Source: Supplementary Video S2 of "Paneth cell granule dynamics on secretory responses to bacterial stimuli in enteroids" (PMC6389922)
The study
The authors grow enteroids, closed three-dimensional cultures of mouse small intestinal epithelium with crypt-like protrusions around a central lumen. Paneth cells, which hold granules, sit at the base of the protrusions. The cells' apical surfaces face the lumen and their basolateral surfaces face the medium. The authors image Paneth cells live and test substances given from either side.

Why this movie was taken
It is a test of the microinjection method, using a tracer dye rather than a stimulus. A needle (tip inner diameter 3-4 µm) is inserted between a crypt-like structure and the villus-like lumen of an enteroid at day 3-4 of culture, and fluorescein is injected. Grey is the transmitted-light (DIC) image; green is fluorescein fluorescence. One panel, confocal microscope, 37 °C, scanned at 15 frames/s. The printed clock (h:mm:ss) runs from 0:00:00 to 0:04:59; many frames in the file are repeats. Scale bar 50 µm. Mouse strain is not stated for this movie; C57BL/6 was used for the secretion experiments.

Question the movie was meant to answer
Where is the fluorescein signal before, during and after injection, how does it change over time, and does the enteroid itself change?

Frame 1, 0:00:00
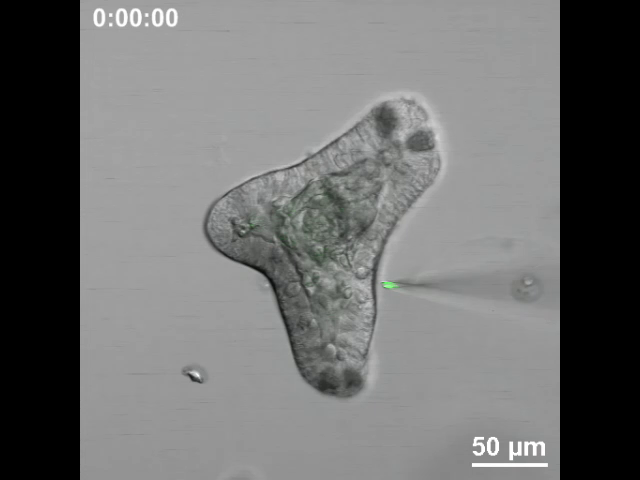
The enteroid is a sealed sac of mouse small-intestinal epithelium, intact and not yet injected. Its single layer of columnar cells forms a smooth, unbroken wall around a central villus-like lumen and extends into three crypt-like protrusions. In crypts, stem cells and Paneth cells share the base, and their progeny move toward the villus region, where old cells are shed. Here shedding goes inward, so the rounded, crumpled material packing the lumen is probably dead cells and mucus. Dense dark patches at the ends of two protrusions fit clusters of granule-filled Paneth cells, although DIC alone cannot identify them.

Tight junctions normally keep the apical, lumen-facing side separate from the basolateral side bathed by medium. The experiment asks whether a needle can cross this wall and deliver solute to the apical side alone, and whether the epithelium then holds it there. Fluorescein only traces where the fluid goes and should not stimulate secretion.

At present the needle tip sits just outside the basal surface, between one Paneth-bearing protrusion and the central lumen. Fluorescein is bright only within the tip, with no visible plume in the medium. The faint patchy signal in the lumen precedes injection, so it is probably autofluorescence from shed material and serves as the baseline.

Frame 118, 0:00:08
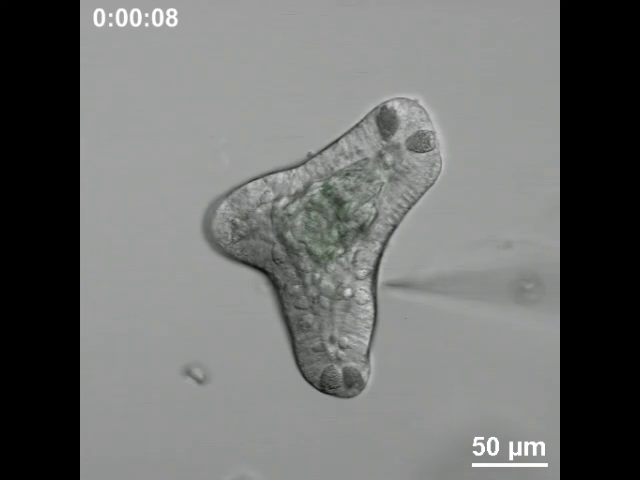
The enteroid has not yet been injected and its epithelium has not changed: the wall is continuous and the needle remains outside the basal surface. The focus shifted through the tissue in the last two seconds, so the loss of fluorescein signal at the tip reflects the tip leaving the confocal plane, not dye release. The faint lumen signal persists at this depth with no added dye, which supports autofluorescence from shed cells.

The new plane shows the dark patches as compact, sharply bounded bodies with a grainy interior, two at each of two crypt ends. Each is roughly 13-15 µm wide and 18-24 µm long, so they look more like single Paneth cells than the clusters I suggested earlier. Dense packing of granules probably makes them dark. In Paneth cells generally, such granules, about 1 µm across, store antimicrobial proteins for apical release (PMC11567556). In the crypt nearer the needle, a narrow lumen runs toward this pair, a likely route for injected solute to reach their apical surfaces.

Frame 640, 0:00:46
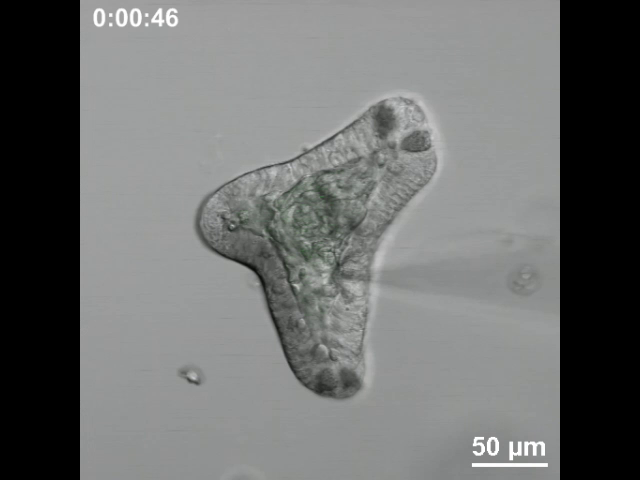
The epithelium is now being dented by the needle, and no dye has visibly entered the lumen. At 0:00:14 fluorescein was again confined to the tip just outside the basal surface, confirming that its earlier loss was a focus effect. By 0:00:27 the tip had advanced about 30 µm at a depth away from the mid-plane, and by 0:00:29 a dark fold had formed ahead of it.

At 0:00:38-0:00:44 fluorescein reappears inside the glass and ends directly behind the fold, so the fold is where the tip presses on the sheet. Nearby columnar cells bend around it. Cell-cell adhesion and the cortical cytoskeleton probably let the sheet yield as a unit. Dye that stops at the fold favours a dent over a hole, although a small puncture cannot be excluded.

The lumen remains near its faint baseline. The patches among rounded bodies in the third protrusion, the one without a dark pair, were visible before contact, so they are probably autofluorescent shed material. The deformation stays local: the protrusions keep their shape and the presumed Paneth cells remain dark.

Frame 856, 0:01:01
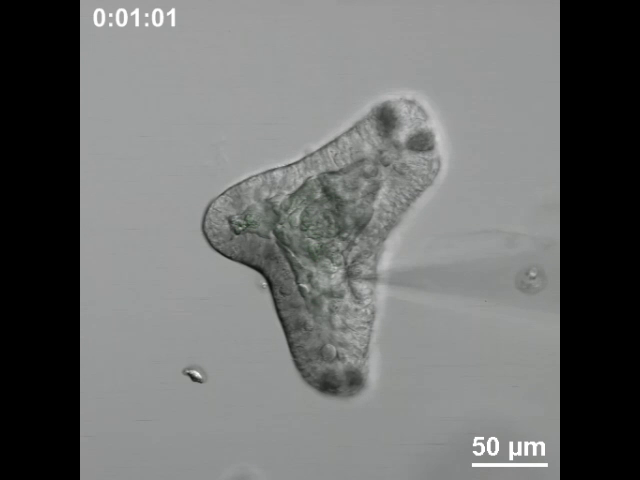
The needle tip has reached the inner side of the epithelial wall, but the lumen has not visibly received dye. Fluorescein marks the tip at the apex of the fold, roughly 20 µm inside the basal outline, so the fold is where the needle pushes the epithelium toward the lumen. The tip signal fades and returns several times, being bright near 0:00:48, 0:00:53, 0:00:58 and 0:01:00, always within a few micrometres of the same spot. The tip is therefore held still while it moves in and out of the confocal plane, and nothing is visibly released.

Fluorescein is small, so a substantial release would be expected to spread beyond the tip within seconds. Instead, the signal keeps its size at the tip, the lumen stays near baseline and no dye outlines the lateral spaces between cells. Either the apical surface still covers the tip, stretched like a tent, or the tip is through and injection has not begun.

The fold persists without visibly spreading, and the presumed Paneth cells remain dark, with no obvious loss of granules. The final small shift carries enteroid, needle and debris together, so it is not tissue movement.

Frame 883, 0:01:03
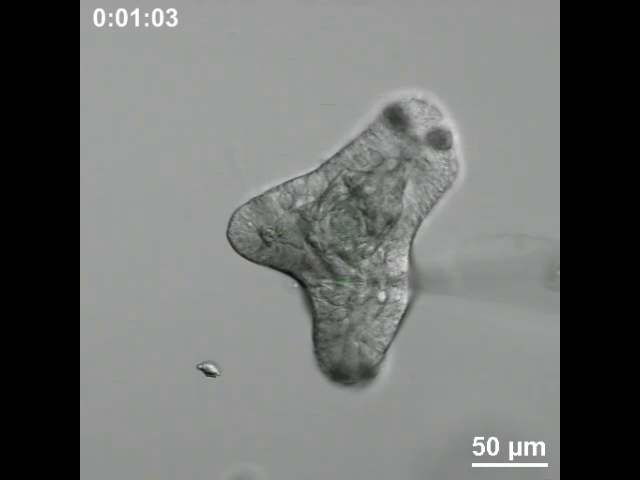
The needle has probably just pierced the epithelium. It first drove the wall into a sharp tent with fluorescein-filled glass behind the apex, which favours my earlier reading that the sheet still covered the tip. It then thrust across the lumen, and a blurred shadow appeared briefly beyond the far wall, so it may have overshot through that wall or passed above or below it.

On withdrawal the fold vanished, although fluorescein still marks glass roughly 40 µm inside the near basal surface. The whole scene moves with the needle: nearby debris goes about 9 µm away during the thrust and about 17 µm back, so part of the motion is carried by the surrounding gel or the stage. The enteroid moves farther than the debris in both directions, and its waist comes farther toward the needle than its crypt ends. Cells around the puncture probably grip the shaft and transmit the pull through their junctions and cytoskeleton.

The lumen remains near baseline and no dye appears in the medium, so injection has not visibly begun and the seal is untested. The presumed Paneth cells remain dark, with no obvious granule loss.

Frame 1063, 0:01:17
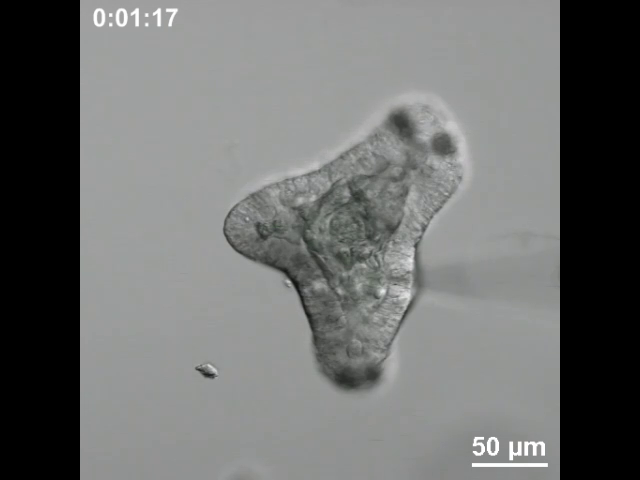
The epithelium now seems to have settled around the needle, and there is still no visible injection. From 0:01:08, fluorescein marks the tip about 35 µm inside the near basal surface, roughly 10 µm less deep than before. The columnar cells there form an upright palisade about 20 µm thick, so the tip appears to lie beyond their apical side, in the neck between the central lumen and the needle-near crypt. This fits successful entry, though one optical plane cannot prove it.

The wall bulges slightly outward at the entry site, as expected if cells still grip the shaft during a small withdrawal. The tip signal does not spread before fading by 0:01:17, so the fading is probably refocusing rather than release. The lumen's faint signal dims and returns with focus, again consistent with shed material.

The far wall looks continuous here, but without luminal dye its seal remains untested. The presumed Paneth cells stay dark, with no clear granule loss.

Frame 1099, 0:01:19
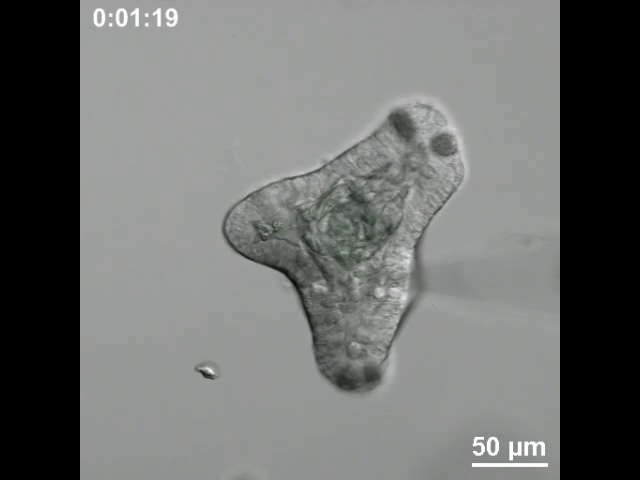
The enteroid shows no visible biological change; the focal plane sweeps through it and most of the way back, and there is still no sign of injection. The faint luminal signal stays on the crumpled contents, shifting toward the crypt farther along the lumen and then returning in nearly the same pattern within about a second. Released fluorescein would be expected to spread through the luminal fluid and persist, so this again favours autofluorescent shed material. No bright tip appears at these depths, so the tip probably lies outside the planes scanned.

The sweep does give the clearest view yet of the presumed Paneth cells. At 0:01:18 all four are sharply bounded and packed with distinct granules, which strengthens their identification. They have therefore kept most of their granules after the probable puncture. Needle entry has not caused obvious mass degranulation, although release of a few granules could be missed. The epithelium's outline remains continuous in the planes seen, but its seal is still untested.

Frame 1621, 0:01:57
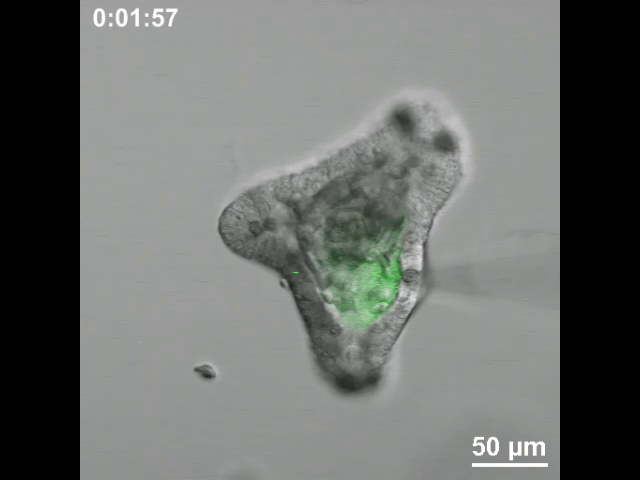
The enteroid is now receiving fluorescein on its apical side, and the epithelium is holding it in. The tip is back in focus from 0:01:21, and at 0:01:25 dye begins to spread from it as a small patch in the neck beside the needle-near crypt, confirming that the tip is in the lumen. It fills out to a sharp border along the apical surfaces by 0:01:38, then spreads toward the crypt and back along the near wall into the central lumen.

The dye-filled area grows steadily for about half a minute, far slower than free diffusion over this distance: slow injection and hindrance by mucus and shed cells probably limit it. The focal plane is steady, so the change of shape is real. The neck lumen widens, the wall beside the needle thins from about 20 to roughly 12 µm, and the enteroid's outline gains about 7% in area, as expected if injected fluid stretches a closed sac.

No dye outlines the lateral spaces or forms a plume outside, which argues against a large leak at the puncture or far wall; the momentary streak at the far wall is too brief to count. Dye has not visibly reached the presumed Paneth cells, which remain dark but are too blurred to judge granule loss.

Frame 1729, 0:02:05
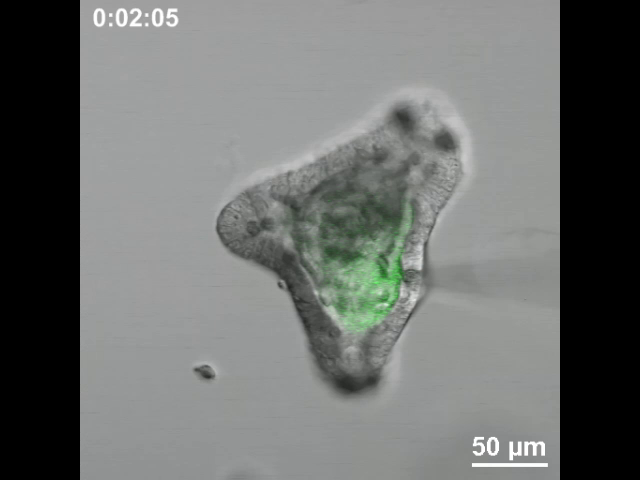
The injected fluid is now opening a path between the epithelium and the shed material, carrying fluorescein along the apical surfaces toward the needle-distant crypt. Between 0:01:57 and 0:02:05, the dye along the near wall advances roughly 10-15 µm, and its thin seam broadens into a continuous channel a few micrometres wide. The packed core of the lumen stays much dimmer, so the dead cells and mucus probably act as a loose plug that fluid peels away from the living cells. Free diffusion would cover this distance in about a second, so gradual opening of the gap probably sets the pace. A faint signal beside the far wall may be a similar route, but a slight focus change makes this uncertain.

The front facing the needle-near crypt barely moves, perhaps because its lumen is narrow or plugged. The epithelium's outline is stable and its apical border still holds the dye, with no plume outside. Dye has not visibly reached the presumed Paneth cells in either crypt.

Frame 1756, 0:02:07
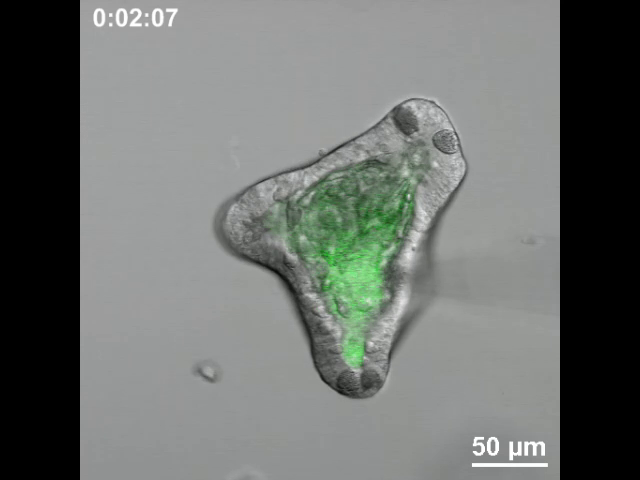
Fluorescein has filled the needle-near crypt, bathing the lumen-facing side of its base. The focus sweeps through the enteroid in under two seconds, so the apparent advance is mostly a change of depth, and the dye's arrival time is unknown. My earlier reading that the front had stalled, perhaps at a plug, was wrong: that plane missed this crypt's open lumen. Here the dye forms a column about 13 µm wide, ending within a few micrometres of the two presumed Paneth cells.

During the sweep, fluorescein also appears in line with the needle across the wall, most simply dye inside the glass, supporting true penetration. Dye also follows the near wall to the mouth of the needle-distant crypt, but weaker signal there and in the third protrusion overlaps autofluorescence.

All four presumed Paneth cells are sharp, granule-packed and exclude dye, so filling has caused no obvious mass degranulation. With no plume outside or dye between cells, the epithelial barrier appears to hold.

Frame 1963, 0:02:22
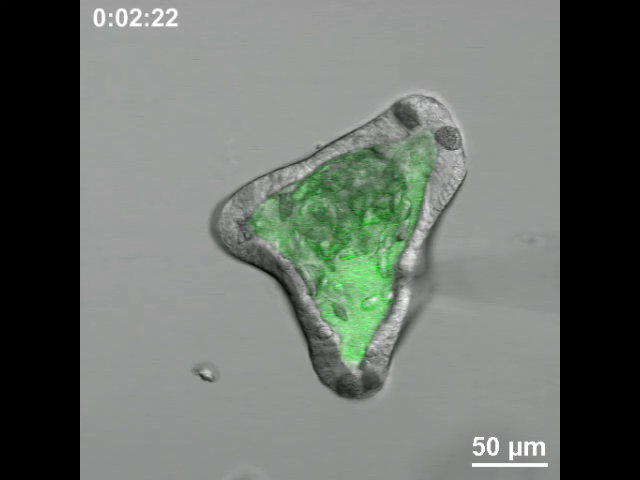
Fluorescein now reaches all three protrusions, and the injected fluid is inflating the enteroid as a sealed sac. A focus change around 0:02:12 exaggerates the early jump, but from 0:02:14 the channel along the near wall steadily widens and brightens. It opens into the needle-distant crypt, where dye now ends within a few micrometres of the presumed Paneth cells. The third protrusion fills too, resolving the earlier ambiguity with autofluorescence.

The wall thins while the outer outline expands by only a few micrometres, so luminal pressure is probably stretching the columnar cells sideways and flattening them. The core of shed material remains dimmer, with dye running around it and between its rounded bodies, which supports the plug idea. Two bodies in the neck exclude dye, perhaps shed cells with intact membranes or dense debris.

The four presumed Paneth cells stay dark, with no obvious mass granule loss despite the stretch. With no plume outside and no dye between cells, the junctions seem to hold.

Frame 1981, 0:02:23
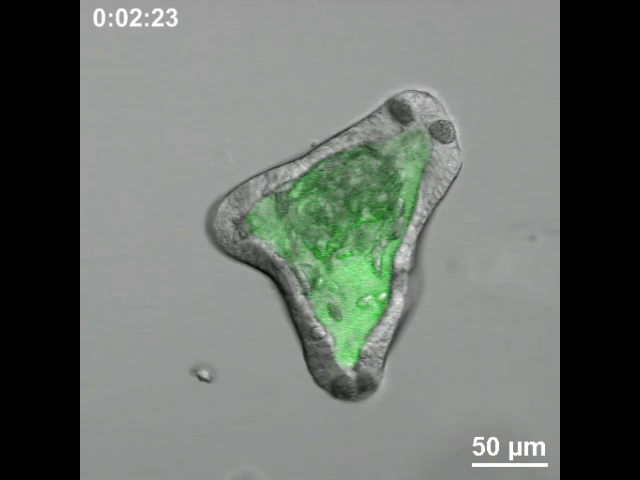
The needle is probably coming out, and the epithelium closes around the puncture without visibly losing its fluorescein. The enteroid is first drawn about 5 µm toward the needle as the shaft's shadow vanishes from the wall, then springs back beyond its starting position, all within about a second. The nearby debris barely moves, so this is mostly tissue motion. It suggests that cells gripped the shaft and then let go. The two Paneth-bearing crypt ends settle slightly farther apart, perhaps as the strained wall relaxes.

A narrow dark seam remains in the wall where the needle entered, but dye still ends at the apical border, with no plume outside. Elastic recoil and neighbouring cells pressing together probably close the hole at this speed; active actomyosin repair in other epithelia is usually slower. A small, rapidly diluted leak could be missed. The lumen stays distended, and the four presumed Paneth cells remain dark and granule-packed, so release has caused no obvious mass degranulation.

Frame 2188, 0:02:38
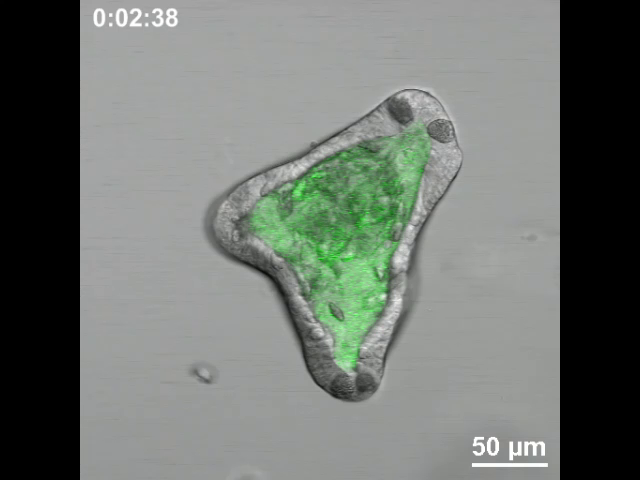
With injection apparently over, fluorescein is evening out inside the sealed lumen. The neck beside the needle-near crypt gradually dims, while the needle-distant crypt, the third protrusion and parts of the shed core brighten. A dye-excluding body in the neck barely moves, so this is probably diffusion rather than bulk flow. A molecule this small should cross about 100 µm of open fluid in roughly 10-15 s, which fits. Bleaching or slight leakage could add to the neck's dimming but would not brighten the far protrusions.

The core stays uneven, with brighter rims and patches, probably because dye enters the gaps between dead cells and may bind some of them.

The outer outline and the distended lumen hold their size, and no plume appears at the puncture, where the narrow seam persists. The epithelium therefore seems to retain both fluid and dye without the needle. All four presumed Paneth cells remain dark and granule-packed, although dye now reaches up to the pair in the needle-distant crypt.

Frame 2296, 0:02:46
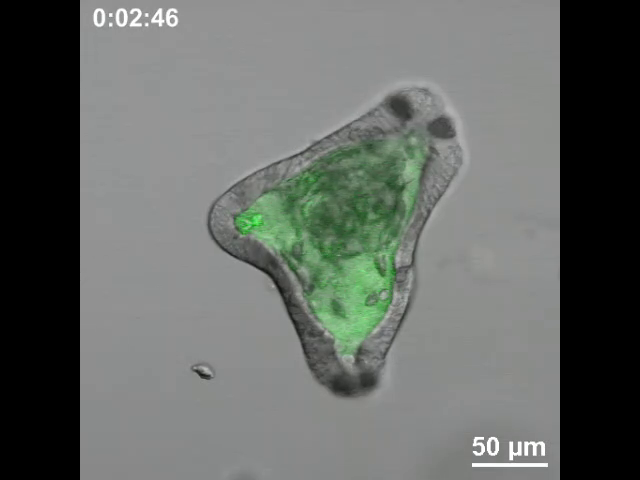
The enteroid keeps holding fluorescein on its apical side, and little in it has really changed. From 0:02:39 to 0:02:45 the transmitted-light image is absent, so fluorescein can be read alone. It forms a single patch with a sharp edge that matches the lumen and crypt channels. Outside, it falls to the level of the medium within about 10 µm, no more slowly at the puncture than at the far wall, so no leak is detectable, although very faint signal could be lost in the dark display. The pattern is almost steady, so the fast phase of mixing has probably slowed.

At 0:02:43 the focal plane shifts, which accounts for the apparent emptying of both Paneth-bearing crypts; a leak would not clear their ends so abruptly while the neck stays full.

The shed core falls from about 70% to about half of the neck's brightness in this plane, so dense dead cells and mucus probably still leave little room for dye. A clump about 15 µm across at the end of the third protrusion outshines the surrounding fluid, probably dead cells that bind dye, are autofluorescent, or both.

When the tissue image returns, the puncture site is a narrow, dark-edged segment of wall with no dye crossing it. The presumed Paneth cells remain dark, but are too blurred to judge granules.

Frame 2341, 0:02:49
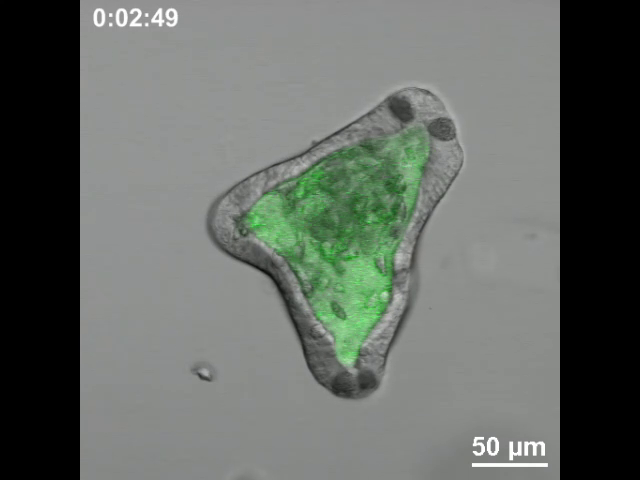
The enteroid is holding its dye without visible change: for about three seconds the fluorescein pattern, outline and luminal width stay steady, so the closed epithelium is probably near a resting state after mixing.

The focal plane then moves abruptly at 0:02:49, and both Paneth-bearing crypts again appear filled almost to their ends. This return confirms that their earlier apparent emptying was a focus effect, and shows that dye still bathes the route to the presumed Paneth cells. All four are sharper, dark and dye-free. The grainy interior is clearest in the needle-distant crypt, which argues against mass degranulation about 25 seconds after probable needle withdrawal, though loss of a few granules would escape notice.

The dark-edged segment at the puncture stays visible as the plane changes, but its edges become slanted and less sharp. The disturbance therefore continues through some depth of the wall and probably follows the needle's track, with cells pressed together along it. Fluorescence still ends at the apical border, with none visible between cells or in the medium, so the barrier appears to hold at this depth too.

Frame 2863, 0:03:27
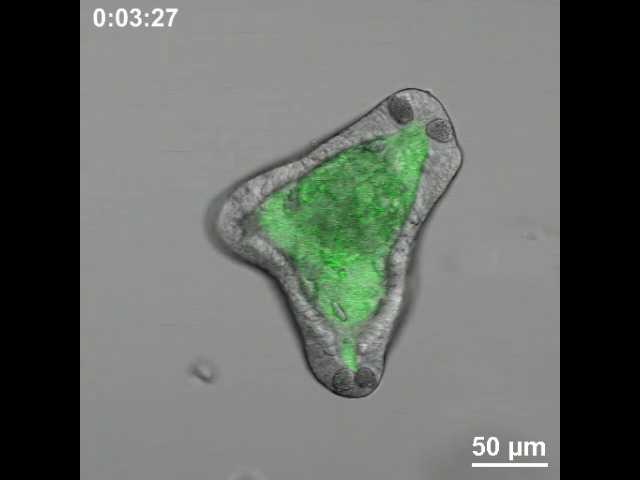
The enteroid keeps both its dye and its shape: after a refocus before 0:02:56, its outline, luminal width and fluorescein boundaries stay nearly fixed for half a minute. About a minute after probable needle withdrawal, the medium shows no plume and the lateral spaces between cells show no dye, so the junctions and the closed puncture seem to hold, though slow seepage could be diluted beyond detection.

Within the shed core, the brightest rims soften slightly. Dye may be working deeper among the dead cells and mucus, but bleaching or a small focus drift could do the same.

This plane resolves the crypts well. Fluorescein fills a channel roughly 10 µm wide in the needle-near crypt, reaching the junction between its two presumed Paneth cells. The dim gap between channel and neck came with the refocus, so it probably reflects the lumen curving out of plane, not a blockage. All four cells remain dye-free and granule-packed, so neither the lasting stretch nor apical fluorescein has caused obvious degranulation.

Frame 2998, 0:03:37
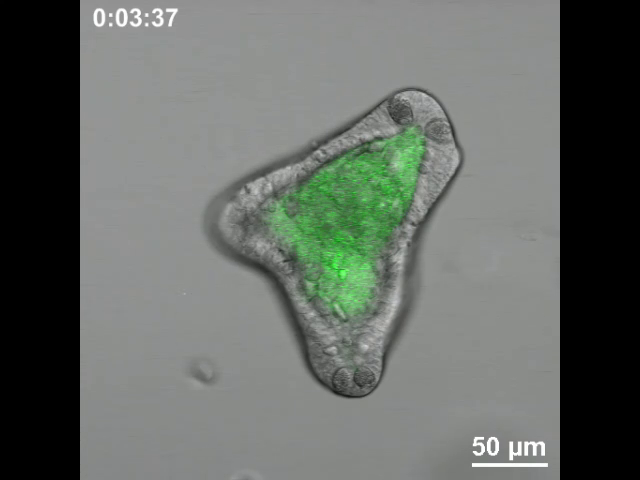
The enteroid holds its fluorescein without visible change until 0:03:34. About 70 seconds after probable needle withdrawal, the closed wall still retains dye and luminal volume. The small elongated body that excludes dye stays in place in the neck, so there is no sign of flow toward a leak.

The focal plane then moves toward the edge of the lumen. The needle-near crypt's channel almost disappears, dye retreats from the third protrusion and the wall looks thicker, all within about three seconds while the outer outline stays put. A leak or collapse would be expected to shrink the sac or release dye outside, and neither is seen. The apical border blurs, probably because the epithelium slopes inward here and is cut obliquely. The shed core looks more evenly fluorescent, perhaps because fluid also runs over its surface.

All four presumed Paneth cells still exclude dye and contain granules. One in the needle-distant crypt looks paler, with granules mainly in its middle, but this came with the refocus and probably reflects a cut near the cell's edge rather than secretion.

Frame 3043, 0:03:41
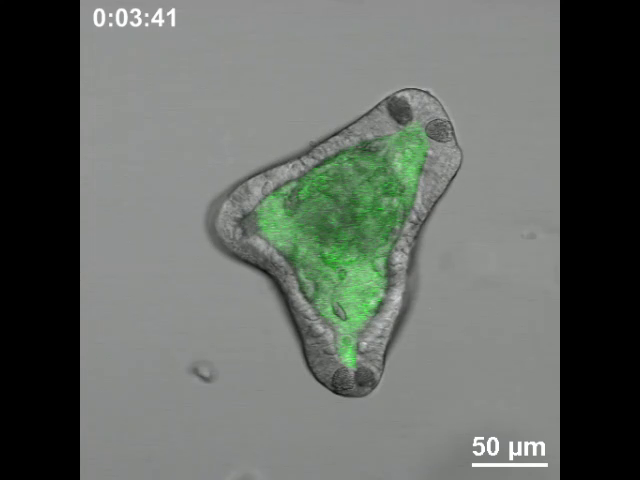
The enteroid still holds its dye and its shape; the large changes come from the focal plane sweeping through it and most of the way back in about four seconds. The needle-near crypt's channel and the dye in the third protrusion return almost at once, confirming that their loss at 0:03:37 was neither leakage nor collapse.

The sweep shows how the sac is filled. Fluorescein is strong over the contents near the lumen's edge but weak in the core deeper in, so injected fluid probably forms a shell around a compact plug of shed cells and mucus. The clump at the third protrusion's tip is as conspicuous as at 0:02:46, so it is probably fixed dead material.

At 0:03:38-0:03:40 a thin dark line crosses the wall at the puncture, free of visible dye. Neighbouring cells have probably pressed together there without fully remodelling.

The paler presumed Paneth cell is dark and granular again, supporting a focus effect rather than secretion.

